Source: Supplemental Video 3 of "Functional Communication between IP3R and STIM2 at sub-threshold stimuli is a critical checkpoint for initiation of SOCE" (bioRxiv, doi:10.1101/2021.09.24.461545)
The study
The authors tag the cell's own STIM2, a protein of the endoplasmic reticulum (ER) membrane that senses ER calcium, with the fluorescent protein mVenus by CRISPR knock-in in HEK293 cells. They ask what controls where STIM2 sits and how it behaves near the plasma membrane, at rest and after stimulation.

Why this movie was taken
It tests the role of extended synaptotagmins 2 and 3 (E-Syt2/3), proteins that tether the ER to the plasma membrane. Both were knocked down with siRNA (label SiESyt2/3). The single greyscale panel shows mVenus-STIM2 by TIRF microscopy, which lights up only the thin layer of the cell next to the coverslip. Frames are 10 s apart, with a printed clock running from 00:00 to 10:00 (min:s). Frames 1-12 are unstimulated (Basal); 1 µM carbachol (CCh), an agonist that triggers calcium release from the ER, is present from about frame 12 to 36, and 100 µM from frame 37 to 61. No scale bar is given and no control cell is shown.

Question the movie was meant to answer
With E-Syt2/3 knocked down, how is STIM2 distributed near the plasma membrane, and does its number of spots, brightness or movement differ between rest and each carbachol dose?

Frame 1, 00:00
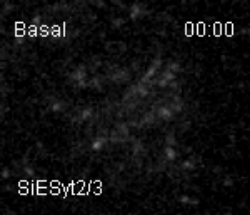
STIM2 spans the ER membrane, with a lumenal EF-hand that binds calcium. Its affinity for calcium is lower than that of STIM1, so some STIM2 is already active at rest (PMC6267984). In work on other cells, STIM2 that has lost calcium clusters, extends its cytosolic domain and binds PIP2 in the plasma membrane through its polybasic tail, where it gates Orai channels to refill the ER. E-Syt2 and E-Syt3 hold cortical ER against PIP2-rich plasma membrane, so knocking them down asks whether STIM2 needs those junctions to settle there. Carbachol will then drain the store through muscarinic receptors, phospholipase C and IP3, modestly at 1 µM and more strongly at 100 µM, while also consuming PIP2.

At rest, this cell keeps a small amount of STIM2 near the plasma membrane: roughly ten compact, dim spots are scattered over the footprint, probably STIM2 clusters at surviving ER–plasma membrane junctions. Between them lies a faint haze with one short streak, probably STIM2 spread through ER tubules that dip into the TIRF layer. Resting knock-in cells without this knockdown, in the study's companion movies, show several times more distinct spots, so the sparseness fits a loss of junctions; with one cell each and unknown display scaling, that is suggestive only. One frame says nothing about mobility.

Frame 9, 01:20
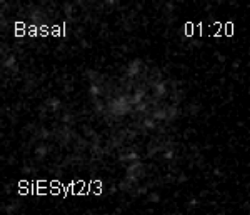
At rest, most of this cell's STIM2 is not held in place near the plasma membrane. Of the brightest spots in any frame, only about a third are still there 10 s later, and a bright patch at 00:10 is gone by 00:20, while the haze, allowing for falling background, shows no clear trend. This weakens my earlier reading of the spots as clusters at surviving junctions: many are probably STIM2 in ER tubules that briefly enter the TIRF layer, or clusters that assemble and let go. Sampling every 10 s cannot separate sideways travel from appearance and loss, and the faint signal adds flicker.

Some sites do retain or recapture STIM2. One central spot stays in the same place from 00:50 to 01:10 but is gone by 01:20, and a site toward the lower right edge is occupied at 00:00, 00:30–00:40 and again at 01:20. Tethers that do not need raised calcium could keep a few junctions there; E-Syt1 is a weaker candidate, because it moves to junctions mainly when cytosolic calcium rises (PMC10758431).

In resting knock-in cells without this knockdown, from the companion movies, about three-quarters of the brightest spots persist over a similar step. Weak anchoring here therefore fits loss of E-Syt2/3, though one cell per condition cannot prove it.

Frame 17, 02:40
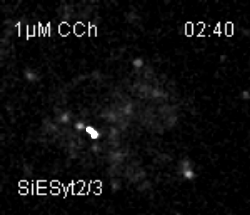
Around the start of 1 µM carbachol, this cell begins holding STIM2 at a few discrete sites, without a broad rise in the haze near the plasma membrane. Distinct spots become modestly more frequent, from about six per frame at rest to about eleven by 02:20–02:40. One spot on the left of the footprint appears at 01:40 and stays in place to 02:40, brightening to saturation at 02:20–02:30 before it dims; another, near the lower right, is faint at 02:10 and brighter at 02:20–02:40. These outlast most resting spots, while others still vanish within about 20 s. Mild store depletion probably lets some STIM2 cluster and bind PIP2 at surviving junctions, perhaps held by E-Syt1 as calcium rises or by other tethers. However, the left spot is already bright in two frames still labelled Basal, so its formation cannot be credited to carbachol; only its later brightening could be.

The saturating, elongated body beside that spot at 02:40 may not be an ordinary STIM2 cluster: it is larger than any other spot so far and was absent at 02:30. A fluorescent particle or vesicle entering the TIRF layer is possible, so I would not count it as recruitment.

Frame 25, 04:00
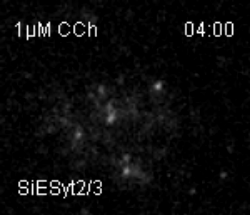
At 1 µM carbachol, this cell still builds no broad layer of STIM2 near the plasma membrane; instead, STIM2 keeps returning to a few sites, and the modest increase in spots seen at 02:20–02:40 has faded by 03:40. A central site is occupied at 03:20–03:30, empty at 03:40–03:50 and filled again at 04:00. A lower site holds STIM2 at 03:10–03:20, is barely detectable at 03:30, then returns at 03:50–04:00. A lower-right site, slightly above the one used at 02:30, is occupied on and off until 03:50 but is empty at 04:00.

The left spot dims by 03:10 and recovers in place at 03:20. From 03:30 to 04:00 a spot persists slightly below it, so the cluster either shifted or was replaced by a neighbour. Probably a few junctions survive on other tethers, and mildly depleted STIM2 binds there too weakly to stay; ER tubules repeatedly dipping into the TIRF layer could look similar. Resting cells also showed reoccupation, so a carbachol effect remains unproven.

The saturating body was gone by 02:50, so it left within 10 s.

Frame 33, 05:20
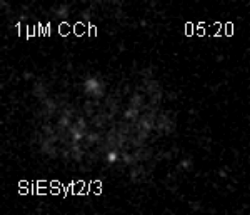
At 1 µM carbachol, this cell now holds STIM2 firmly at one site, while most of the protein near the plasma membrane still comes and goes. The spot on the left of the footprint stays put from 04:00 to 05:10, brightens to a peak around 04:50–05:10, then fades by 05:20. Counting from 03:30, it lasts nearly two minutes, far longer than most resting spots, so my earlier suggestion that STIM2 binds too weakly to stay does not hold for every site. Probably this is a surviving ER–plasma membrane junction where STIM2 accumulates and then partly leaves, or the ER there moves slightly out of the TIRF layer.

Elsewhere, the central and lower spots of 04:00 disperse or are replaced, and a faint patch near the lower edge at 05:10 becomes a compact, brighter spot at 05:20, suggesting local clustering. STIM2 has not risen across the footprint. A stationary spot outside the main footprint also flickers, so immobility alone does not prove a STIM2 cluster or a carbachol effect.

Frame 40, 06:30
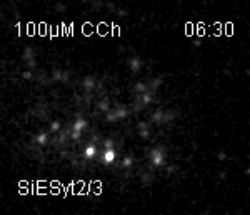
Within 10–20 s of the switch to 100 µM carbachol, this cell gathers STIM2 into many more, brighter clusters near the plasma membrane, its first clear response to the agonist. STIM2 is still sparse at 06:00, as under 1 µM; several compact spots appear by 06:10, and two become saturating by 06:30. Stronger IP3-driven store loss probably strips calcium from more STIM2, which clusters and binds the plasma membrane despite some PIP2 consumption. The haze between spots does not rise comparably, arguing against a simple focus shift.

The brightest cluster grows at the lower-edge site already used at 05:20 and 05:40, so STIM2 probably refills an existing junction. Its neighbour holds position and brightens from 06:20 to 06:30, but a spot farther left and an upper-left group disperse after 06:10: anchoring remains uneven. Recruitment thus survives this knockdown, perhaps through E-Syt1, other tethers or residual E-Syt2/3; without a control, impairment cannot be judged. Brightness alone was a poor reason to exclude the 02:40 body, though its brevity still sets it apart.

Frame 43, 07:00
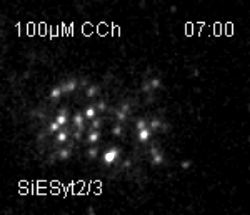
During the first minute of 100 µM carbachol, this cell moves from filling two dominant clusters to holding STIM2 at many separate sites, with bright spots rising from about ten at 06:30 to over twenty at 07:00. Clusters now grow in place: one on the right side of the footprint brightens steadily from 06:30 to saturation at 07:00, and left and central spots seen from 06:40 stay put and are brighter by 07:00. This stepwise filling suggests that calcium-free STIM2 diffuses through the ER and is captured at existing junctions, probably held by E-Syt1, other tethers or residual E-Syt2/3, although STIM2 binding could itself stabilise new contacts.

The lower-edge cluster persists throughout but gains a second lobe at 06:50 that shrinks by 07:00, perhaps a neighbouring cluster or an ER tubule joining and partly leaving. Capture is still not permanent: the bright neighbour of 06:30 empties by 06:40, yet its site partly refills at 06:50 and dims again by 07:00, so the place can be reused even when STIM2 leaves it. An upper spot disappears after 06:50.

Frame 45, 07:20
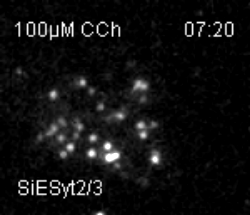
During the second minute of 100 µM carbachol, this cell keeps STIM2 at many sites near the plasma membrane but redistributes it among them, with little net gain in spot number. The lower-edge cluster stays fixed while its second lobe refills, and both lobes saturate by 07:20. The lower-right site fills sharply by 07:10 and stays bright. Meanwhile, a central cluster that was bright at 07:00 almost vanishes by 07:10, and two left clusters dim, so the filling I described earlier was not one-way.

An upper site is dim, then saturating at 07:10, then dim again in the same place. This suggests rapid gathering and release of STIM2, or ER moving briefly closer to the membrane, rather than lateral travel. On the right, one spot fades as its immediate neighbour brightens, possibly by local exchange. A faint streak above centre at 07:10 may be an ER tubule carrying STIM2. Strong depletion thus sustains recruitment, but only some junctions retain STIM2; whether E-Syt2/3 loss causes this turnover needs a control.

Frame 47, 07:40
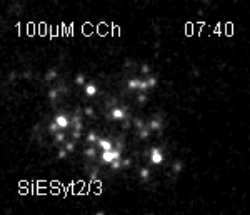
During this part of the 100 µM response, this cell keeps many of its STIM2 sites in place but changes how much STIM2 each one holds, and it adds sites: bright spots rise from just over twenty at 07:20–07:30 to about thirty at 07:40. Three clusters, on the left, above left and at the centre, fill in place and are saturated by 07:40. The central one begins at 07:20 as a spot with a tail, so STIM2 spread along an ER tubule probably condensed into it. Meanwhile the right-hand pair and the upper-left spot dim without vanishing.

Near the lower-edge cluster, the upper neighbour fades at 07:30 and returns saturating, while the left neighbour brightens and then dims. These opposite changes argue against a focus shift and suggest STIM2 exchange among lasting contacts, or local ER movement. The upper-right patch resolves into a row of three spots, possibly along one tubule.

Dim remnants also temper my 07:20 reading: many sites that lose brightness still retain some STIM2. The lower-right cluster remains steadily loaded, so strong depletion still sustains recruitment.

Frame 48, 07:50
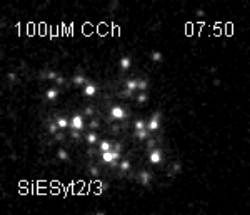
Late in the second minute of 100 µM carbachol, this cell refills sites that had dimmed, while its main STIM2 clusters stay put. The right-hand pair, faint at 07:40, brightens in place, as does a dim spot on the upper left. This supports reading dim remnants as lasting ER–plasma membrane contacts that can recapture calcium-free STIM2.

On the left, the saturating cluster shrinks while STIM2 in a faint strand beside it condenses into a bright, elongated cluster within 10 s. STIM2 may have passed between them through continuous ER, but separate loss and capture would look the same. The central cluster enlarges, and the above-left, lower-edge and lower-right clusters remain saturated.

Retention is still uneven: two spots appear near the upper edge, while several dim lower-left spots fade or vanish. The row of three loses its right member and its middle one dims, so if they shared a tubule, their anchoring differs. Recruitment therefore continues alongside local turnover, whose dependence on E-Syt2/3 remains untested here.

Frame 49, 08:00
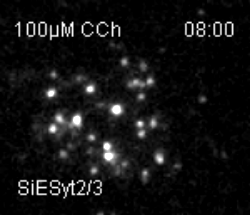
Two minutes into 100 µM carbachol, this cell keeps its largest STIM2 clusters loaded while smaller ones lose, gain or rearrange their STIM2. The central, left and lower-edge clusters remain saturated. Continued store depletion probably keeps enough STIM2 active to hold these sites full.

Local exchange shows most clearly beside the left cluster. The spot that was saturating at 07:50 dims and sits slightly higher, while STIM2 brightens at a fainter site just below it, with haze linking the group. STIM2 may pass between neighbouring contacts through continuous ER, though separate release and capture would look the same.

On the right, the lower member of one close pair condenses as its neighbour dims. The upper-right row blurs into a short chain and its right end refills, supporting a shared tubule. The lower-right cluster dims and shifts by about half its width, so it is less fixed than I had described. New faint spots outside the footprint cannot be assigned to this cell.

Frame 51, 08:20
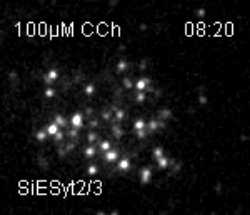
Just over two minutes into 100 µM carbachol, this cell disperses one of its largest STIM2 clusters while loading smaller sites, so recruitment continues with its distribution changing. The central cluster shrinks by 08:10 and leaves only dim spots and haze by 08:20. Continued depletion therefore does not keep every large site full, as I suggested at 08:00. STIM2 may have unbound and spread through the ER, or that ER may have retracted.

The left cluster dims and stretches at 08:10, then refills in place, while a neighbour on its outer side saturates. A strand briefly joins that neighbour to a new outer spot, and another links spots above the lower-edge cluster, probably ER tubules through which STIM2 can pass. The lower-edge cluster then dims as a faint site beside it becomes bright. The upper-right chain condenses mainly into one spot, whereas the lower-right cluster elongates and resolves into two.

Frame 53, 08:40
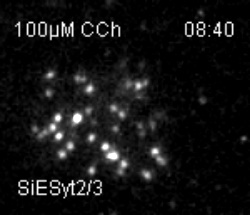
Between two and three minutes into 100 µM carbachol, this cell unloads STIM2 from contacts on its right side while loading others at the lower left, so the response persists but its distribution shifts. On the right, the upper member of the close pair dims by 08:30 as its lower partner and an outer neighbour brighten; by 08:40 all three are faint. That order could mean brief exchange before release, or local ER retraction. At the lower left, faint haze condenses into two compact spots, and spots above and below the outer neighbour of the left cluster brighten as that neighbour dims.

The spots above left and above the lower-edge cluster lose more than half their brightness at 08:30 and refill in place by 08:40, supporting contacts that outlast their STIM2 load. A slight focus change may contribute to the widespread dimming at 08:30, but the bottom spot brightens then, so it cannot explain everything. The left and lower-edge clusters stay saturated, whereas the dispersed central cluster does not re-form; only small spots occupy that area.

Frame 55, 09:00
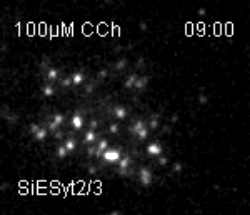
Three minutes into 100 µM carbachol, this cell concentrates STIM2 in a few anchored clusters while many intermediate sites lose it. The lower-edge cluster stays saturated and broadens, and the upper lower-right spot saturates as its partner fades. Meanwhile, the main upper-right spot disperses into dim pieces, the bottom spot nearly empties by 09:00, and the three spots outside the left cluster dim as an outer neighbour briefly brightens, with a faint strand between them. These opposite changes favour STIM2 redistribution or local ER movement over a focus shift.

Other loading is short-lived: the upper lower-left spot saturates at 08:50 and falls back within 10 s. The central pair becomes one spot, through merging or loss of the upper member. The left cluster grows a tail, then narrows and shifts slightly toward it, so even this contact is not rigid.

The right-hand site regains a bright spot at 08:50 before spreading into a dimmer group, so the unloading I described at 08:40 was temporary. Whether the decline in bright sites is lasting needs later frames.

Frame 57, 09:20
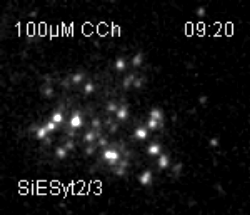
More than three minutes into 100 µM carbachol, this cell reloads STIM2 at the outer left and along the right side while releasing it at the upper left, so the decline in bright sites I noted at 09:00 was not lasting. Outside the left cluster, the ends of a dim strand saturate by 09:10, then the middle brightens to form a linked row of three. STIM2 is probably collecting at separate contacts along one ER tubule.

On the right, the diffuse group condenses into a saturating spot by 09:20 and its outer neighbours brighten; the spot beside the lower-right cluster fills stepwise. Two upper-edge sites also gain STIM2. The upper-left trio holds until 09:10, then one spot nearly vanishes and two dim, which argues against a general focus change.

The left cluster remains saturated, whereas the lower-edge cluster shrinks and resolves into two lobes, so STIM2 probably sits there in adjoining contacts. Recruitment is thus sustained, with exchange and local ER movement still indistinguishable.

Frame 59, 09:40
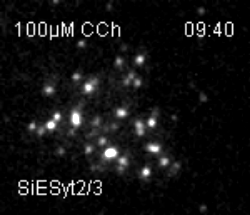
Nearly four minutes into 100 µM carbachol, this cell keeps its left and lower-edge contacts full and only partly reloads the upper left. Of the trio that released STIM2 at 09:20, one spot stays empty and one stays dim, while the third regains STIM2 stepwise over 09:30–09:40. The above-left cluster next to them, faint at 09:00, saturates in place by 09:40, so neighbouring contacts load independently. The two lobes of the lower-edge cluster fuse into one saturated body by 09:30 that persists, consistent with STIM2 filling adjoining contacts.

In the outer row, the upper spot dims by about half at 09:30 and refills by 09:40, while the lower end fades and the middle saturates. The saturating right-hand spot splits into two dimmer lobes. Below the lower-edge cluster, haze condenses into a saturating spot that dims within 10 s as the site just above it fills, suggesting short-range handover, though ER movement could look the same.

Store depletion therefore still sustains recruitment, with anchoring and rapid turnover coexisting. Their dependence on E-Syt2/3 remains untested here.

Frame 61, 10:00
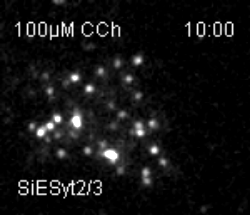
At the end of the movie, four minutes into 100 µM carbachol, this cell still keeps STIM2 in about thirty bright clusters, with no sign that recruitment is ending. Its left and lower-edge clusters stay saturated. Around them, the above-left cluster and the upper end of the outer row dim at 09:50 and refill in place by 10:00, probably as STIM2 returns to lasting contacts. A slight focus change may contribute, but the right-hand pair and the outermost upper-left spot brighten at 09:50.

Beside the lower-edge cluster, a neighbour brightens, then disappears as the cluster extends toward it, suggesting merging or handover. The upper-right trio becomes a short streak and then one spot, consistent with STIM2 gathering along a tubule. The central spot fades and stays dim.

Overall, STIM2 forms sparse, mostly fleeting spots at rest, changes little and briefly at 1 µM, and forms more, brighter and longer-lived clusters at 100 µM: about a third of the brightest spots last 10 s at rest, against about three-quarters now. Resting knock-in cells without the knockdown, in companion movies, already hold three-quarters of their brightest spots over a similar step. E-Syt2/3 knockdown therefore probably weakens resting STIM2 anchoring but does not abolish recruitment by strong stimulation; one cell per condition and no knockdown measurement limit that conclusion.

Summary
STIM2 senses ER calcium. When the store falls, known work shows that STIM2 clusters and binds plasma-membrane PIP2 at ER–plasma membrane junctions, where it can activate Orai channels. At rest (00:00–01:50), this E-Syt2/3-knockdown cell keeps only sparse, dim STIM2 spots and faint haze near the membrane; about a third of the brightest spots are still there 10 s later. At 1 µM carbachol (about 02:00–05:50), distinct spots rise modestly, from about six to eleven per frame by 02:20–02:40, then fall back, and a few sites hold or regain STIM2, one on the left for nearly two minutes. A bright left spot present from 01:40 precedes the drug. After the switch to 100 µM at 06:00, compact clusters appear by 06:10 and saturate from 06:20–06:30. About thirty bright sites are filled by 07:40, and recruitment lasts to 10:00 without clear decline, while the haze only about doubles. Greater store depletion probably activates more STIM2, which is captured at contacts that survive the knockdown or that STIM2 itself stabilises. Left and lower-edge clusters persist, while the central one disperses by 08:20 and smaller sites empty and refill.

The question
With E-Syt2/3 targeted, STIM2 is sparse and mostly fleeting at rest (00:00). At 1 µM its spot number rises only slightly and briefly (02:20), and overall brightness is little changed later (05:20). At 100 µM, spots are clearly more numerous, brighter and longer-lived (07:40, 08:40, 10:00): about three-quarters of the brightest persist for 10 s. Movement is only partly resolved, because 10 s sampling cannot separate travel from release and recapture.

This movie has no control, but untreated knock-in cells in the companion movies do differ. At rest they show several times more distinct spots, and about three-quarters of the brightest stay in place over 10–15 s; dimming one of those movies to match this cell's faintness and noise lowers that only to about 0.55–0.75. At 1 µM, one such cell starts from these spots and adds more over three minutes. So E-Syt2/3 loss probably reduces resting STIM2 clusters, their anchoring and the response to a low dose, while strong stimulation restores clustering. The comparison rests on one cell or field per condition, display scaling is unknown, residual E-Syt2/3 may contribute, and the 100 µM response here followed four minutes at 1 µM.

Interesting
First, some sites seem to outlast their STIM2 load. The lower-edge site is used at 05:20 and becomes a dominant cluster at 100 µM, and others dim and refill in place. Lasting junctions could act as reusable docks. I am moderately confident; imaging an independent junction marker (such as MAPPER) alongside STIM2, at faster frame rates, would test this.

Second, strong carbachol may bypass E-Syt2/3. E-Syt2 and E-Syt3 support junctions without needing raised calcium, whereas E-Syt1 moves to junctions when cytosolic calcium rises (PMC10758431), so it could supply contacts only once the cell is strongly stimulated. This is a guess, since no tether is imaged here; also knocking down E-Syt1, and imaging it with STIM2 across both doses, would test it.

Third, recruitment persists for four minutes at a dose expected to consume PIP2. Remaining or resynthesised PIP2 may suffice, or other interactions may hold STIM2. The persistence is clear but its cause is a guess; imaging a PIP2 sensor with STIM2, then acutely depleting PIP2 with a recruitable phosphatase, would separate these possibilities.

